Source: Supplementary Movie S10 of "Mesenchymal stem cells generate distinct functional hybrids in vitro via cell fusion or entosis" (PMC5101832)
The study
The authors mix mouse embryonic stem cells (ESCs) with mouse mesenchymal stem cells (MSCs), sort cells carrying both parental labels, and study how the two cell types combine and what becomes of the hybrids.

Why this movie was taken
It follows living fusion-derived hybrids (heterokaryons: two parental nuclei in one cytoplasm). ESCs express H2B-mRFP (red chromatin) and MSCs express H2B-eGFP (green chromatin); in a shared cytoplasm, nuclei can take up each other's labelled histone. Cells were sorted as eGFP+/mRFP+/E-cadherin+; E-cadherin is an ESC surface marker used for sorting and is not shown as a separate panel. No drug treatment is stated. Panels, left to right, as they appear: DIC with fluorescence overlaid, green-red merge, green, red. Images every 5 min; the printed clock (hours:minutes) runs from 00:00 to 11:30. No scale bar is visible in the supplied frames.

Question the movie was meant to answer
What happens over time to the cell, its two nuclei and their labelled chromatin?

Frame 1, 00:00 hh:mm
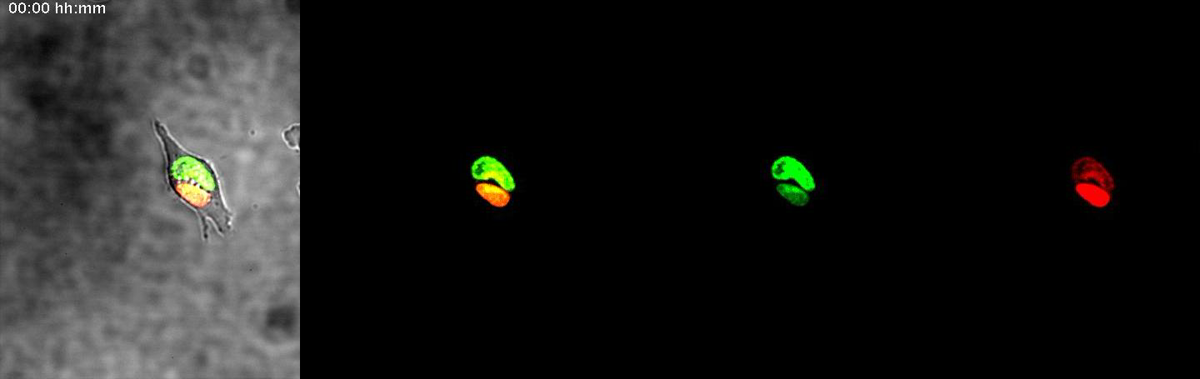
This is a heterokaryon: an ESC and an MSC have fused, so two parental genomes sit in separate nuclei but share one cytoplasm. H2B is made in the cytoplasm, imported into nuclei and built into nucleosomes during DNA replication; H2A–H2B dimers also exchange in existing chromatin more readily than H3–H4 (PMC10293259). After fusion, tagged histone from either parent can therefore enter both nuclei, and each nucleus gradually acquires the other's label. The movie asks whether the two nuclei stay apart, merge, or enter mitosis together and pool their chromosomes, and whether the cell survives.

Fusion evidently happened before filming. A single spindle-shaped, attached cell with drawn-out processes, more MSC-like than ESC-like, encloses both nuclei. The MSC nucleus, rich in H2B-eGFP, is larger and curves around the compact ESC nucleus, rich in H2B-mRFP. Each already carries roughly 40% as much of the other's histone as the other nucleus does; single-labelled cells in this recording show none of the second label, so this is histone exchange and not channel bleed-through. A dark gap separates them over most of their facing surfaces, so they are probably still two nuclei with intact envelopes. Their smooth outlines and lack of condensed chromosomes indicate interphase; the unlabelled patches in the MSC nucleus are probably nucleoli. The attached, spread shape argues against a dying cell or a rounded, engulfed neighbour.

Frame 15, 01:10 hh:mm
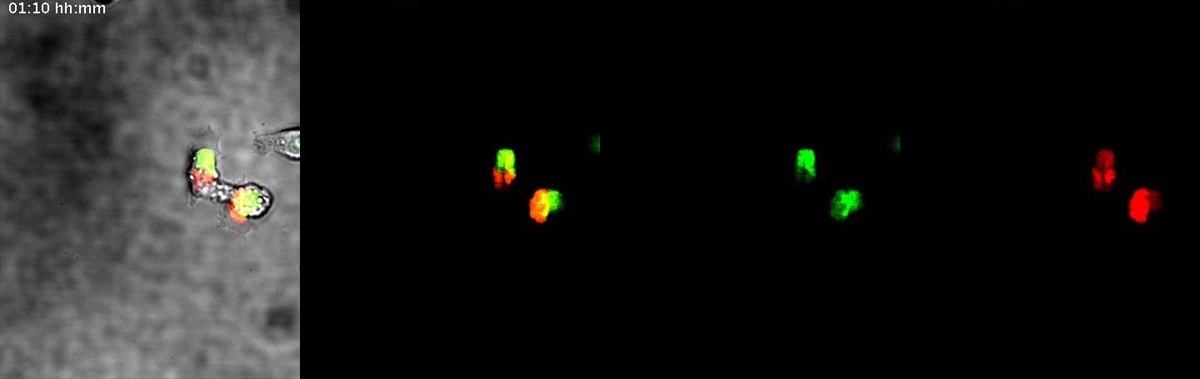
The heterokaryon has divided, carrying both parental genomes through one mitosis. By 00:10 the cell had drawn in most of its processes and was rounding, with MSC chromatin condensed into threads and ESC chromatin also coarser. This synchrony fits shared cytoplasmic CDK1–cyclin B driving both nuclei. The earlier "interphase" cell was therefore probably in late G2 or the start of prophase.

By 00:15 the smooth nuclear outlines were gone and the two sets lay almost against each other, so the envelopes had probably broken down. The dimming until 00:45 is probably chromosomes lifted out of focus by rounding, since both labels return at 00:50 as one compact mass. The cell is cleaving by 00:55 and two daughters stand apart by 01:00, putting anaphase about 35–40 minutes after envelope breakdown.

Each daughter holds H2B-eGFP-rich and H2B-mRFP-rich chromatin. In the upper daughter they form arcs of one ring, as expected of chromosomes on a common bipolar spindle seen end-on, and the ring closes to a cleft by 01:10. The daughters are first joined by a broad, blebbing stalk and draw back toward each other by 01:10 as they begin to spread. Their chromatin widens, probably the start of decondensation. The sets remain side by side; whether each daughter will enclose them in one nucleus is unresolved.

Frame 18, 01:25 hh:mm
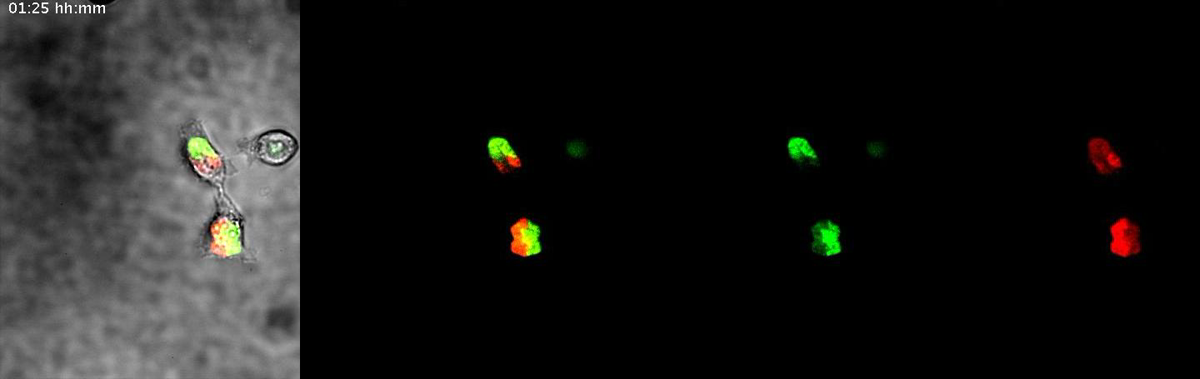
The two hybrid daughters are leaving mitosis, respreading and crawling apart while still tethered. The lower daughter does most of the moving, drawing the stalk between them into a short, tapered neck. Actin-driven traction is probably pulling on a midbody bridge that has not yet undergone abscission.

In the upper daughter, the chromatin settles into a smoother oval, with H2B-eGFP-rich chromatin at the far end and H2B-mRFP-rich chromatin toward the bridge. The lower daughter's chromatin remains lobed, changing shape as the cell moves, with the two sets side by side along its length. In both, the sets now abut closely, which fits a shared envelope forming around them, although a cleft in the upper mass leaves partly separate lobes possible. The parental genomes keep their own territories, as expected if chromosomes hold the positions they had on the spindle. H2B-mRFP is brighter in the lower daughter, from unequal segregation or focus.

A neighbour with only weak H2B-eGFP, probably an unfused MSC, rounds up nearby.

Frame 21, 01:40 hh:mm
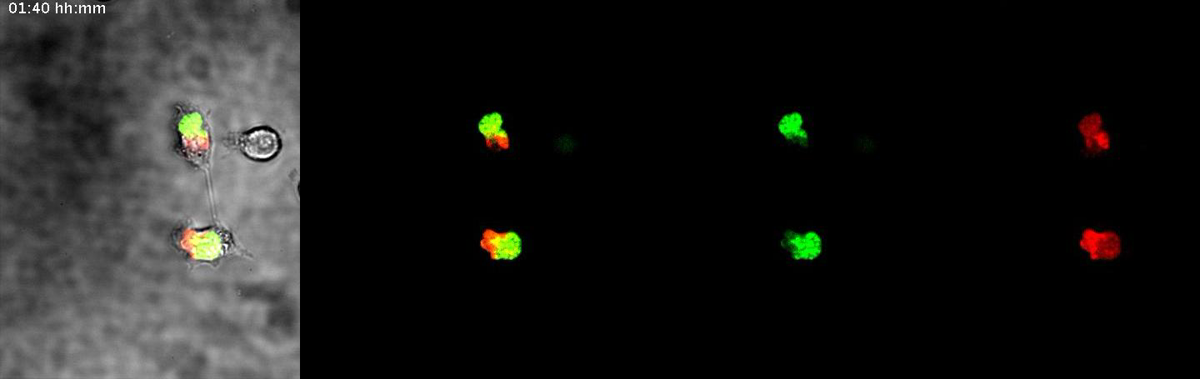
The two daughters pull farther apart, mostly after 01:35, drawing the bridge into a long, thin tether that still joins them. Opposing actin-based traction is probably stretching a bridge that has not yet been cut. Neither histone label is detectable along it, so trapped chromatin is an unlikely reason for the persistence; abscission normally lags furrowing.

The daughter nuclei are soft enough to be moulded as the cells move. The upper one lengthens, then bends at a waist, while the lower one lengthens across the boundary between parental sets and stays lobed. Their lamina is probably still being rebuilt, as expected in early G1. In both, the H2B-eGFP-rich and H2B-mRFP-rich regions deform together without a consistent gap, favouring one shared envelope, though tightly pressed nuclei are not excluded. The territories remain unmixed.

The neighbour stays rounded; its faint H2B-eGFP dims, possibly from focus.

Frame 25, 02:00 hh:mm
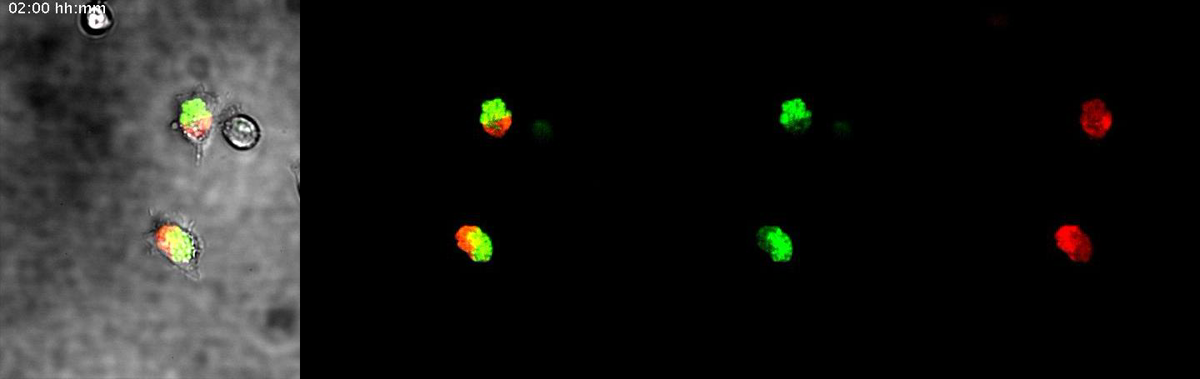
The two hybrid daughters have probably completed abscission. The bridge joins them through 01:55, but by 02:00 it is gone and the upper daughter keeps only a short tail pointing toward its sister, as expected of a severed bridge drawing back. The break falls within one 5-minute interval, as the lower daughter moves away. ESCRT-III cutting at the midbody and rupture under traction both remain possible, and a remnant too thin to see is not excluded.

The daughter nuclei smooth their outlines. The upper one loses its waist and becomes a compact oval. The lower one draws in its lobes, keeping a small notch, but lengthens again at 02:00, so it is not simply rounding up. Lamina reassembly and less pulling probably both contribute to the smoothing. Each parental pair now shares a nearly continuous outline, strengthening the case for one envelope, yet the H2B-eGFP-rich and H2B-mRFP-rich territories stay unmixed.

The rounded neighbour drifts toward the upper daughter without fusing; its faint H2B-eGFP partly recovers, supporting focus as the cause of the earlier dimming.

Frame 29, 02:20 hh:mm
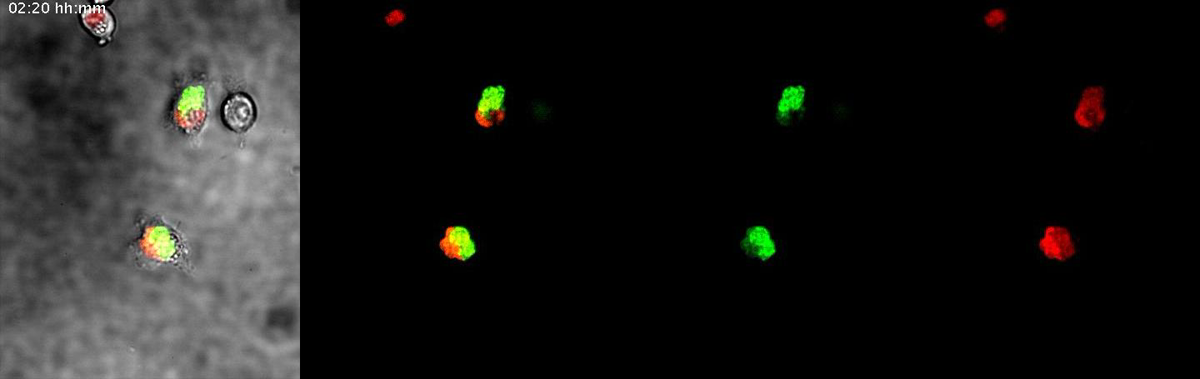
The two hybrid daughters remain separate in early G1. No bridge reappears and the upper daughter's tail shortens, which supports completed abscission and a remnant being drawn in.

Their nuclei have not stiffened into a fixed shape. The upper nucleus lengthens again from 02:10 as its MSC-derived half narrows, while the lower one stretches by 02:10–02:15 and becomes compact by 02:20. Shifting cytoskeletal forces on a still-soft lamina probably cause this, though nuclear rotation could contribute.

A dark patch opens in the upper nucleus's ESC-derived territory by 02:15 and persists. It may be an envelope fold or a re-forming nucleolus excluding chromatin. Weaker H2B-mRFP extends through the MSC-derived territory, consistent with histone exchange, yet the parental territories stay distinct.

A rounded bystander carries H2B-mRFP without detectable H2B-eGFP, probably an unfused ESC; its signal comes and goes, probably with focus.

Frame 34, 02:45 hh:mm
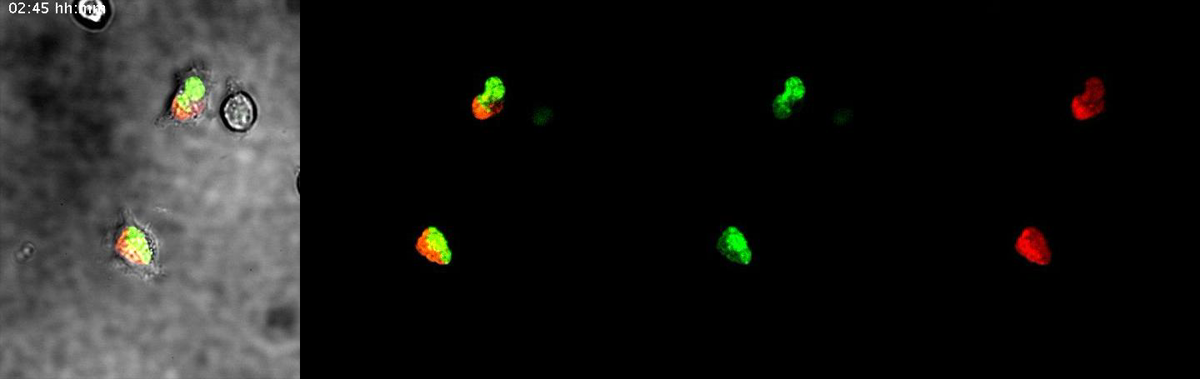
The two hybrid daughters continue spreading and crawling in early G1, and their nuclei remain soft. In the upper daughter, the nucleus narrows into a waist from about 02:30, most clearly by 02:40, then its far knob bends. The waist lies mainly within H2B-eGFP-rich chromatin, not cleanly along the parental border, and this chromatin runs through the neck into the H2B-mRFP-rich lobe. That favours one lobed nucleus over two parental nuclei separating, although overlapping nuclei are not excluded. Cytoskeletal squeezing of an immature lamina is a probable cause. The dark patch persists, still compatible with a fold or nucleolus.

The lower nucleus changes from rounded to wedge-shaped as its cell moves, and its parental border tilts, consistent with the nucleus turning as a unit. The territories stay unmixed in both daughters.

The weakly H2B-eGFP-positive neighbour stays rounded and separate. An unlabelled cell appears beside the upper daughter only at 02:30, probably drifting past without fusing.

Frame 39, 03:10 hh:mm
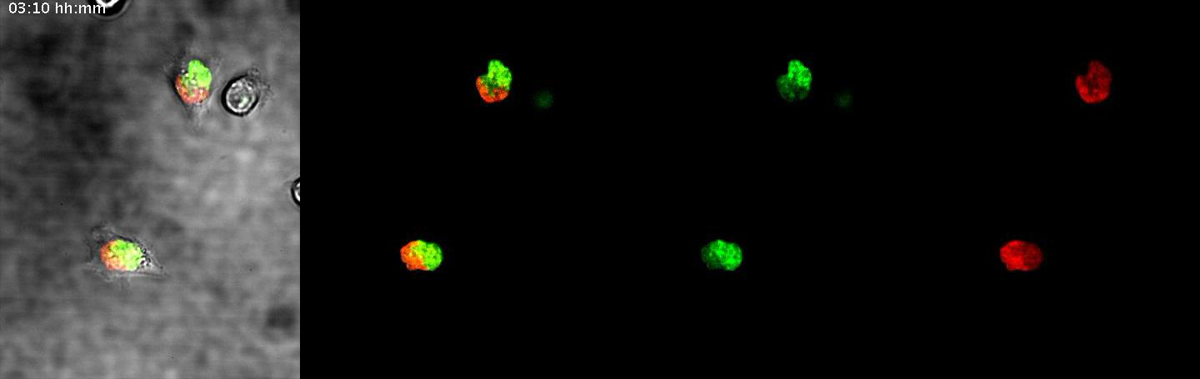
The hybrid daughters are still reshaping their nuclei in early G1, each as a single unit. In the upper daughter, the narrow waist fills out from about 02:50 and the nucleus shortens into a compact body with a side notch. The constriction was therefore reversible, as expected of a soft nucleus relieved of squeezing, and not a step toward pinching apart. The dark patch remains near the parental border, still unexplained.

The lower daughter's nucleus broadens until about 03:00, probably through flattening or post-mitotic import, then becomes an oval along the cell's new long axis as the cell elongates by 03:10. The parental border swings steeper with it, so rotation or cytoskeletal realignment probably moves both territories together. A shallow indentation now marks that border, so a lobed envelope or two pressed nuclei both remain possible.

Territories stay unmixed in both. The weakly H2B-eGFP-positive neighbour stays separate, its signal fluctuating, probably with focus; a ruffled edge at 03:10 may be early respreading.

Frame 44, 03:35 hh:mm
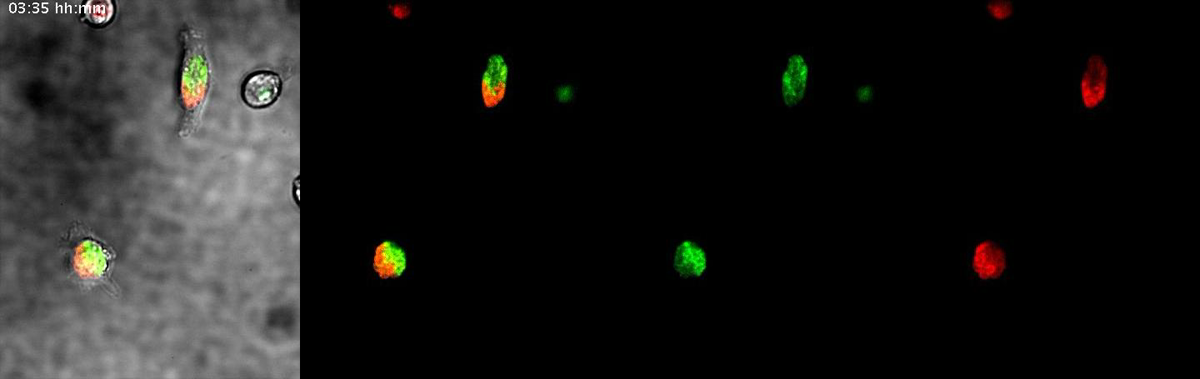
The upper hybrid daughter polarises into a spindle-shaped, attached cell like the original heterokaryon. It extends a process at each end, mainly after 03:20, and its nucleus loses the side notch and lengthens along the same axis. Actomyosin tension along the cell, passed to the nucleus through LINC complexes, probably stretches and squeezes it. The parental halves taper together within one smooth outline, further favouring a single envelope. Dark, chromatin-poor areas remain near the parental border after the notch is gone, so a nucleolus now seems somewhat likelier than a fold.

The lower daughter does the reverse: it retracts its long shape into a compact cell with short ruffles, and its nucleus rounds. The indentation at its parental border fills by about 03:20, so that was probably deformation, not a lasting seam between two nuclei. Territories stay unmixed in both.

The weakly H2B-eGFP-positive neighbour remains rounded, so its ruffled edge at 03:10 was not the start of respreading.

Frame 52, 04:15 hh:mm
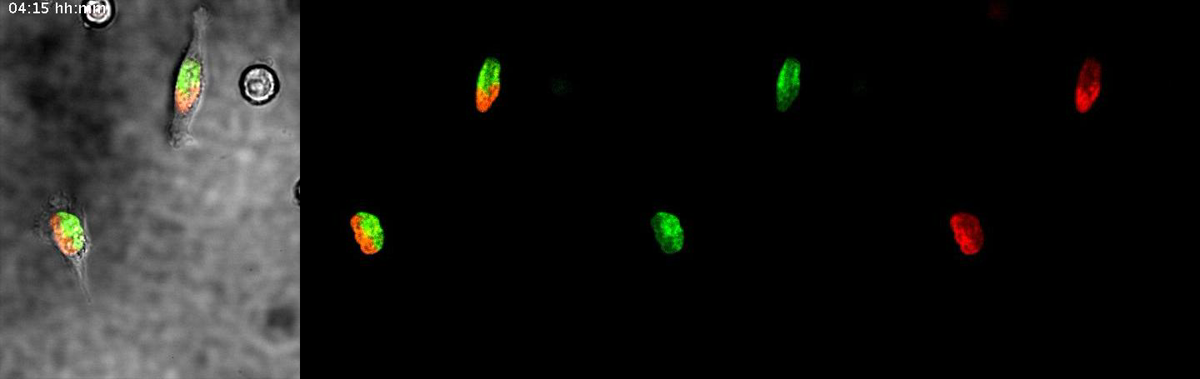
The lower hybrid daughter repolarises and migrates. From its compact state it advances behind a short ruffled edge and draws out a rear process, evident by 04:00 and a long, thin tail by 04:15. This resembles mesenchymal crawling, with actin-driven protrusion in front and a tail that has probably not yet detached.

Its nucleus deforms as it goes. A sharp cleft opens on the ESC-derived side by 03:50, largely fills by 04:00, and the nucleus lengthens along the cell until 04:10, then shortens with a shallow notch. The cleft cuts into H2B-mRFP-rich chromatin, not along the parental border, so it probably reflects local squeezing of a lobed nucleus, not two parental nuclei parting.

The upper daughter keeps its spindle shape and extends its far process. From about 03:50 a narrow tongue of H2B-eGFP-rich, H2B-mRFP-poor chromatin reaches into its ESC-derived territory, so the parental border interlocks. Two pressed nuclei would be unlikely to form such a border. The label difference between the halves has meanwhile fallen to about half its value at 02:15, which fits continuing histone exchange, although the territories remain easy to tell apart.

The rounded neighbours stay separate; their labels dim, probably from focus, though declining health is possible.

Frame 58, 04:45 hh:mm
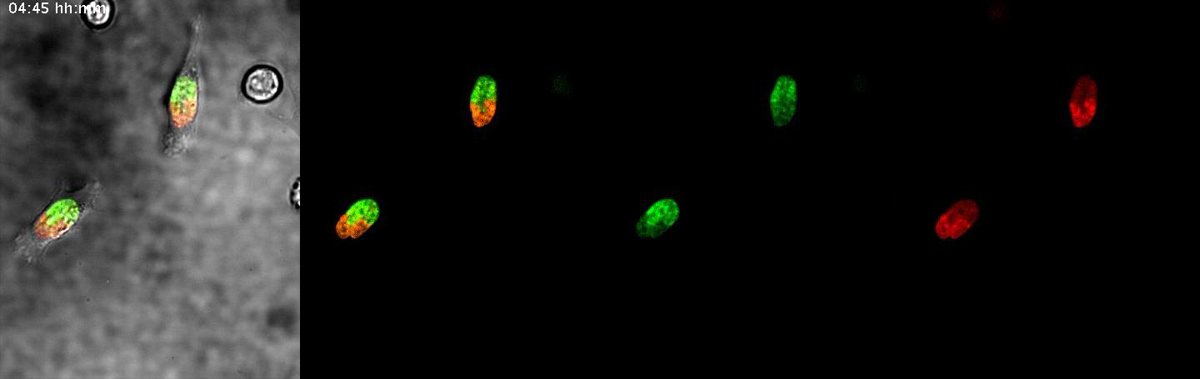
The lower hybrid daughter abandons its previous direction and repolarises along a new axis. It draws in most of its long tail by 04:25 and becomes compact. From about 04:30 it extends a broad process beyond the ESC-derived half, then an opposing one, becoming spindle-shaped by 04:45. Rear detachment followed by new actin-driven protrusion would explain this sequence.

Its nucleus follows: it rounds with the cell, then stretches along the new axis. The parental border, which ran lengthwise at 04:15, now crosses the nucleus. The border tilts before the nucleus lengthens, so partial rotation followed by cytoskeletal stretching is likely.

The ESC-derived cleft reopens by 04:20 and remains as an end notch, which makes a persistent envelope fold likelier than the purely transient squeezing I proposed earlier. It still divides H2B-mRFP-rich chromatin into lobes and does not separate the parental sets, whose territories stay unmixed.

The upper daughter stays spindle-shaped but begins to creep toward its ESC-derived end, where the cell edge broadens. Its nucleus moves about a third of its own length and becomes slightly shorter and broader.

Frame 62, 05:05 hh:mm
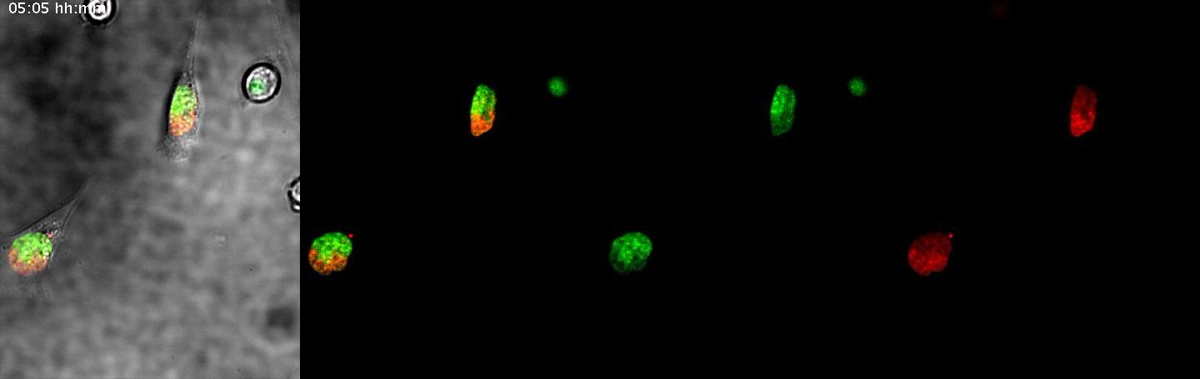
The lower hybrid daughter turns its new axis into directed migration: the broad process beyond its ESC-derived half leads, and the opposite side becomes a long, tapering tail by 05:05. The nucleus moves toward the front and, mainly from 05:00, shortens into a broad, rounded body, probably as stretching along the cell eases. The ESC-derived notch deepens again, supporting a recurrent fold or lobe.

A small H2B-mRFP dot without detectable H2B-eGFP appears behind the MSC-derived end at 04:55, fades, then returns at 05:05, keeping pace with the nucleus. ESC chromatin in this nucleus already carries clear H2B-eGFP, so a micronucleus of lost ESC chromosomes should show it too. A vesicle or attached fragment of ESC origin is therefore likelier, though a micronucleus unable to import new histone is not excluded.

The upper daughter stays spindle-shaped and keeps creeping slowly toward its ESC-derived end. A lengthwise groove crosses its parental border around 04:55, then weakens, favouring an envelope fold there over a nucleolus. Territories remain distinct in both.

The rounded neighbour's H2B-eGFP recovers, supporting focus, not declining health, as the cause of its dimming.

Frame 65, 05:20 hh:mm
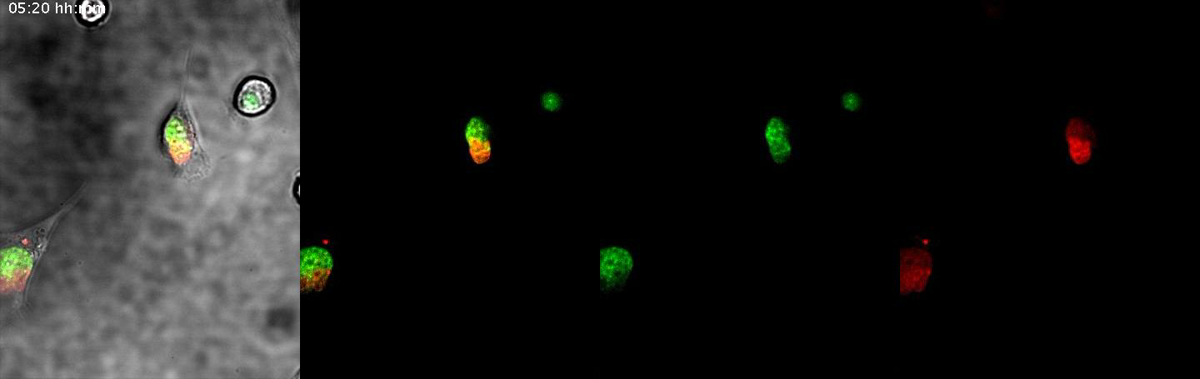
The upper hybrid daughter speeds up its migration toward the ESC-derived end, its nucleus now moving about four times faster than over the previous half hour. Its body advances behind a broad, ruffled edge beyond the ESC-derived half, and the process at the MSC-derived end becomes a thin trailing tail. Actin-driven protrusion and rear contraction probably move it. Its nucleus is carried along, shortening by 05:10, then bending as the MSC-derived half narrows by 05:15, and ending with a shallow waist. A bright transverse line carrying both labels crosses the ESC-derived territory at 05:20, more likely a fold than sudden mixing.

The lower daughter keeps its tail but adds a side process from about 05:15 as it leaves the field, so its leading half can no longer be judged. Its H2B-mRFP dot persists within the cell outline and a gap opens between it and the nucleus. That makes loose debris less likely. It still lacks the H2B-eGFP carried by the nearby ESC-derived chromatin, which favours a vesicle over a micronucleus.

Parental territories stay distinct wherever they can be seen, and the rounded neighbour is unchanged.

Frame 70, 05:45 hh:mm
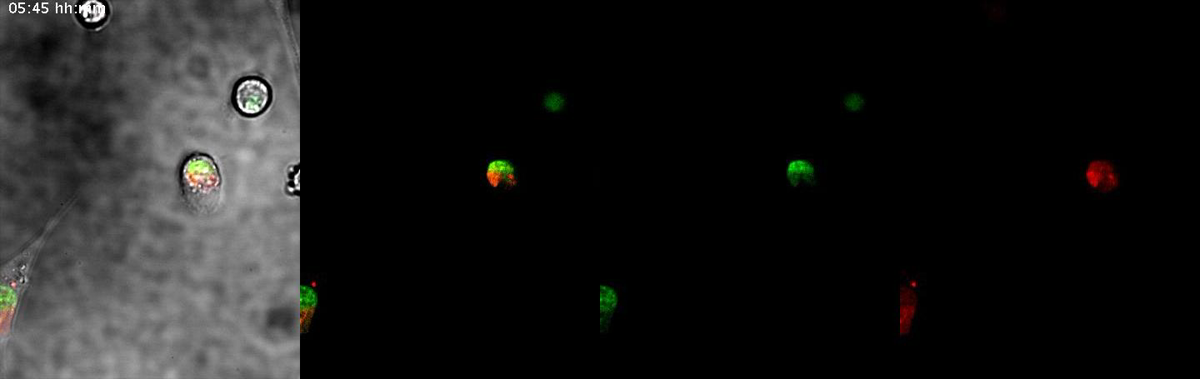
The upper hybrid daughter breaks off its migration, rounds up, then begins to protrude again. Its tail and ruffled front are drawn in by 05:25, probably as adhesions release and cortical actomyosin contracts. A small bulge at 05:30 may be a bleb. A broad, thin protrusion reappears on the former leading side by 05:40 and enlarges by 05:45, so the cell looks viable and has not entered mitosis; neither chromosome condensation nor nuclear fragmentation is visible.

Its nucleus buckles as the cell contracts. A sharp waist forms near the parental border at 05:25, collapses into a small compact mass by 05:30, then broadens into a rounded body notched on the ESC-derived side. The smaller profile probably reflects tilting or folding. Because this waist lies close to the border, two pressed nuclei regain some plausibility, but continuous chromatin through it still favours one lobed nucleus. Territories stay distinct.

The lower daughter continues out of the field, its H2B-mRFP dot travelling with it, which supports an intracellular or firmly attached body.

